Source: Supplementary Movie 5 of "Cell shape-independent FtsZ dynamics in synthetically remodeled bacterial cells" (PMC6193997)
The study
The authors mould living Escherichia coli into unnatural shapes in micron-sized holes in agarose, and examine FtsZ, the tubulin-like protein that assembles at midcell for division. Two drugs make the cells mouldable: A22, which disrupts MreB and so the rod shape, and cephalexin, which blocks division.

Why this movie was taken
It is part of the time-lapse imaging of cells grown in square or rectangular holes. It is a montage of two cells, side by side, both expressing FtsZ-mCitrine from a plasmid (about 30% of total FtsZ) alongside native FtsZ. Fluorescence, shown in grey, reports FtsZ-mCitrine. The cells stand upright and are viewed along their long axis, so the outline is the midcell perimeter seen end-on. Imaging was at about 23–24 °C. Scale bars 1 µm. No clock is printed; the methods give 2 s intervals for time-lapses used for kymographs, but the interval and imaging mode of this file are not stated.

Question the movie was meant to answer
How is the FtsZ-mCitrine signal distributed around the perimeter of square-shaped cells, and does its distribution change with time?

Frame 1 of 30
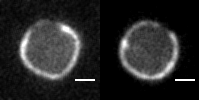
FtsZ, a GTP-binding tubulin relative, polymerises into short filaments that FtsA and ZipA tether to the inner face of the membrane. Together these filaments form the Z-ring, which recruits and organises the septal wall-building enzymes. In other work, filaments treadmill, gaining subunits at one end and losing them at the other, so the ring is constantly rebuilt from a cytoplasmic pool. Here A22 has removed MreB's control of rod shape, letting the cell fill its mould, while cephalexin blocks the septal synthase FtsI, so FtsZ can assemble without the cell completing division. The experiment asks whether FtsZ still covers a perimeter with flatter sides and tighter corners, and whether it keeps moving there.

Both cells have already assembled FtsZ around most of a perimeter about 2.6 µm across, far wider than a normal E. coli. The first cell is a rounded square; the second is rounder, with only slightly flattened sides. FtsZ-mCitrine follows both sides and corners, but unevenly. In the squarer cell the weak stretch runs around one corner and the densest patch lies on the flat side next to it; in the rounder cell the sharpest gap falls on a side. Filaments are probably sparse in the weak stretches. The dimmer interior is probably unassembled FtsZ, plus some out-of-focus light. One frame cannot show whether the patches are fixed to shape or moving.

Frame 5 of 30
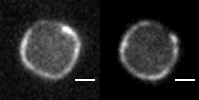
FtsZ is being redistributed within rings that otherwise stay in place, most clearly in the rounder cell. There, the dense patch on the flank opposite the gap stays strong for three frames, then fades without clearly travelling away. Meanwhile FtsZ-mCitrine builds up at one edge of the gap, and the stretch across from it thins, so the gap widens. Gains and losses at different places on one perimeter are hard to explain by bleaching alone. They probably reflect filaments shrinking, growing or bundling locally as subunits exchange with the cytoplasmic pool. Treadmilling could contribute, but no patch has yet moved far enough to show its direction.

The squarer cell changes less: its densest patch persists beside the weak stretch, with modest fluctuations elsewhere, so patches differ in how long they last. Neither outline visibly constricts, so these changes do not depend on the membrane closing in, as expected with cephalexin blocking division.

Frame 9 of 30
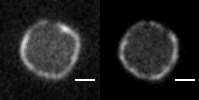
FtsZ is refilling sparse parts of both rings while thinning elsewhere, so gaps are temporary states of the polymer rather than fixed features of the membrane. In the rounder cell, the gap that had widened now narrows: FtsZ-mCitrine reappears along its far edge, leaving a faint bridge and a new small notch further round. The dense patch bordering the gap first stands apart from the flank, then dims as the weak spot between them fills in.

In the squarer cell, the weak stretch narrows to a short gap as signal strengthens along the neighbouring arc and the dense patch reaches slightly toward it. The patch itself loses intensity but stays on the same side of the cell. Some overall dimming may be bleaching, but bleaching cannot fill gaps. Filaments probably extend into bare membrane or assemble there from the cytoplasmic pool; treadmilling fits, though the short shifts do not establish a sustained direction.

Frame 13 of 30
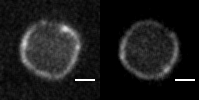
FtsZ keeps rebuilding both rings, but filling a gap does not secure it. In the squarer cell, FtsZ-mCitrine faintly bridges the gap beside the dense patch, then the arc across from the patch thins and the gap reopens wider, leaving a small isolated spot at its edge. Filaments there are probably too few or too short to maintain cover as subunits are lost. The dense patch persists and becomes more compact, perhaps a bundle in which overlapping filaments replace one another.

In the rounder cell, the small notch closes into a continuous but weak arc, while the dense patch beside the other gap fades. That gap sharpens, then regains a faint bridge. A focus on the opposite arc is brightest at the end, but brief brightening there makes its persistence uncertain. Bleaching may contribute to the dimming, but not to this local refilling. These exchanges fit treadmilling or local assembly and loss; neither ring shows sustained one-way movement.

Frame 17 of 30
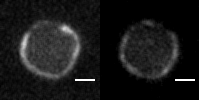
FtsZ in the rounder cell now shows its first clear travelling density. A focus appears on the lower perimeter one frame into this interval and over the next three frames shifts along the membrane onto the neighbouring flank, by about 0.7 µm, spreading as it goes. The site it leaves dims to the ring's average or below. Gain ahead and loss behind are what treadmilling predicts, although the movement is uneven and neighbouring filaments brightening in turn could look similar. Elsewhere in this ring the weak arc breaks up, leaving a short isolated segment between two gaps, probably a surviving or newly assembled filament cluster. The focus on the opposite arc dims and then reappears near the same place, so that site is favoured for now.

In the squarer cell, an arm of FtsZ-mCitrine first reaches toward the dense patch. The arc behind it then thins over the next frames, leaving the flank with an abrupt end and only a faint film across that corner. The weak region has therefore spread away from the patch, which stays in place. The flank filaments are probably losing subunits faster than they gain them near that end, as in treadmilling or simple shrinkage, while overlapping filaments may stabilise the patch. Bleaching probably contributes to the overall fading, but not to these uneven losses and gains.

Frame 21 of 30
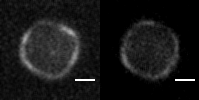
FtsZ rebuilds cover across both gaps, and the squarer cell's dense patch now shifts. FtsZ-mCitrine leaves the patch's gap-facing tip while the patch lengthens along its side of the cell, away from the gap, moving its densest part by roughly a quarter of a micron. Loss at one end with gain at the other is what treadmilling predicts, so the patch is probably a group of renewing filaments rather than an immobile bundle. Sliding or unequal growth and loss could look similar. Meanwhile a weak arc spans the gap, its junction with the flank closes, and the flank loses density.

In the rounder cell, the travelling density on the lower flank first pauses, then moves on in the same direction, gaining strength and advancing by about half a micron toward the rejoining arc while the membrane behind it dims. Continued one-way movement strengthens the treadmilling reading, though the pause leaves room for separate sites brightening in turn. The isolated segment rejoins the flank through a weak, fluctuating arc, while the other gap remains poorly covered. The focus on the opposite arc spreads into a dim band, weakening my suggestion of a favoured site.

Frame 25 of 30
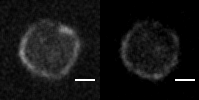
FtsZ in the squarer cell partly undoes its last rearrangement. The dense patch's strongest part returns toward the gap almost at once, and by the end its tail along the side has faded, leaving a blunt, compact cluster. This back-and-forth weakens my treadmilling reading of the earlier shift: filaments of opposite polarity, or unequal growth and loss within a bundle, could move the patch's centre either way. The weak arc across the gap thins again. On the flank beyond it, the densest FtsZ-mCitrine passes to a second site, about half a micron further from the gap. That site brightens while the first is still visible, so this looks like neighbouring filaments gaining in turn rather than one patch travelling.

In the rounder cell, the travelling density goes a little further up the flank, then weakens as the next stretch ahead of it brightens. It may have passed on into that stretch, but a dense patch sat there at the start of the movie, so an old site could also be reassembling. The rejoined arc loses most of its density next to the gap, which stays poorly covered. A focus strengthens on the lower perimeter, a little short of the earlier foci on the opposite arc. Bleaching probably adds to the fading, but these local gains show that FtsZ is still being redistributed.

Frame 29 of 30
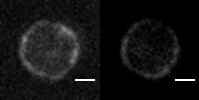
FtsZ in the squarer cell becomes more evenly spread as its dominant patch loosens and other sites gain density. The patch lengthens along its side, its densest part shifts slightly away from the gap again, and it then dims, while a weak arc of FtsZ-mCitrine covers more of the gap. On the flank beyond the gap, a focus forms nearer the gap, fades and returns while the second site persists and then dims, which again fits neighbouring filaments taking turns. A dense stretch also builds over several frames on the opposite flank and is strongest at the end, with no visible track from the patch. Filaments probably assemble or bundle there, although fast movement between frames could be missed.

In the rounder cell, the arc beyond the larger gap regains density for two frames as the flank next to it extends, then thins again. The focus on the lower perimeter disperses quickly, and density later builds further along toward the opposite arc. A notch in the neighbouring flank opens, then closes, while the larger gap stays sparse. Bleaching probably contributes to the overall dimming. Neither outline constricts, so FtsZ keeps remodelling on sides and corners without the membrane closing in.

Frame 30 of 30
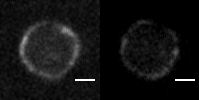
FtsZ ends the movie still shuffling between sites, and the more even spread in the squarer cell does not last. The dominant patch regains a compact, dense end beside the gap, and the stretch that had built up on the opposite flank loosens into a weaker band. On the flank beyond the gap, a focus becomes a longer dense stretch. The patch's repeated loosening and recovery suggests local rebundling or renewal of filaments near one favoured, but not fixed, site.

In the rounder cell, FtsZ-mCitrine strengthens on the arc bordering one side of the larger gap and in a focus on the far flank, while the lower perimeter loses density. The gap itself stays sparse. One step in so dim a ring cannot separate treadmilling from noise or local exchange.

Across the movie, FtsZ covers sides and corners unevenly and changeably, with no visible constriction. One stretch in the rounder cell travelled well over a micron one way, as treadmilling predicts; elsewhere density mostly rose and fell in place or shifted briefly both ways, and neither ring circulated as a whole.

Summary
FtsZ forms short GTP-dependent filaments tethered to the membrane; in other work they treadmill, exchanging subunits with a cytoplasmic pool. Here A22 allows moulding and cephalexin blocks division. No clock is shown; at the methods' 2 s interval, which may not apply, 30 frames would span about a minute.

Both cells start with FtsZ-mCitrine around most of a perimeter about 2.6 µm across, but unevenly. In the rounder cell, a dense flank patch fades without clearly travelling by frame 5, a widened gap partly refills by frame 9, and an isolated segment remains by frame 17. From frame 14 to about frame 22 a dense stretch travels roughly 1.4 µm one way, from the lower perimeter up the neighbouring flank. In the squarer cell, the gap shortens by frame 9, reopens by frame 13, and is weakly spanned by frame 21. Its dense patch shifts away from the gap by frame 21, returns by frame 25, then loosens and compacts again by frame 30. Overall dimming is probably largely bleaching, but local gains show redistribution. Neither outline visibly constricts.

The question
FtsZ-mCitrine lines sides and corners in a patchy, incomplete ring, and its distribution changes. Frames 1, 9, 14, 17, 21, 25 and 30 show this best: gaps narrow, reopen or move while dense stretches brighten, fade or shift. In the squarer cell FtsZ covers three corners, while the fourth carries the sparse stretch and the densest patch lies on a side, so no corner preference is seen. The other cell's sides are too weakly flattened to test one well.

The movie answers clearly that the distribution is uneven and changes, but only partly how. The travelling stretch in frames 14–22 is the best evidence for treadmilling, which the movie's caption also names. Its movement is uneven, averaging about 0.17 µm per frame. At 2 s that would be near 85 nm/s, about three times the 28 nm/s reported in E. coli (PMC9525312), so the interval may be longer or separate sites may contribute. Most other changes are reversals or brightening in place, which fit exchange or bundling as well. Neither ring circulates as a whole.

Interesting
1. The squarer cell's densest FtsZ patch repeatedly loosens and recovers on one side, next to the sparse corner. It could be a renewing bundle stabilised by crosslinkers such as ZapA, which in vitro slows reorganisation of the filament network without changing treadmilling speed (PMC6917738), or a site favoured for another reason. I am confident it persists, but not why; tight corner curvature is unlikely, since it sits on a side. Compare many cells, with and without *zapA*, and use single-molecule lifetimes to test renewal.

2. Each ring keeps a sparse sector even though filaments temporarily enter it. One lies on a corner and the other on a side, so shape alone is unlikely to explain both. Local membrane tethers could be scarce, filaments could be too few, or ring tilt could mimic a gap. I am moderately sure the sectors recur. Image FtsA or ZipA alongside FtsZ in three dimensions, and vary FtsZ levels.

3. Interior and ring signals dim together in both cells, to about half in the squarer one and further in the rounder one, where a clipped dark background exaggerates the fall. Exchange could spread bleaching between cytoplasmic and assembled FtsZ, but direct bleaching or focus drift could do the same. The dimming is clear; its cause is uncertain. Vary light dose, and bleach only one arc to measure recovery and pool loss.

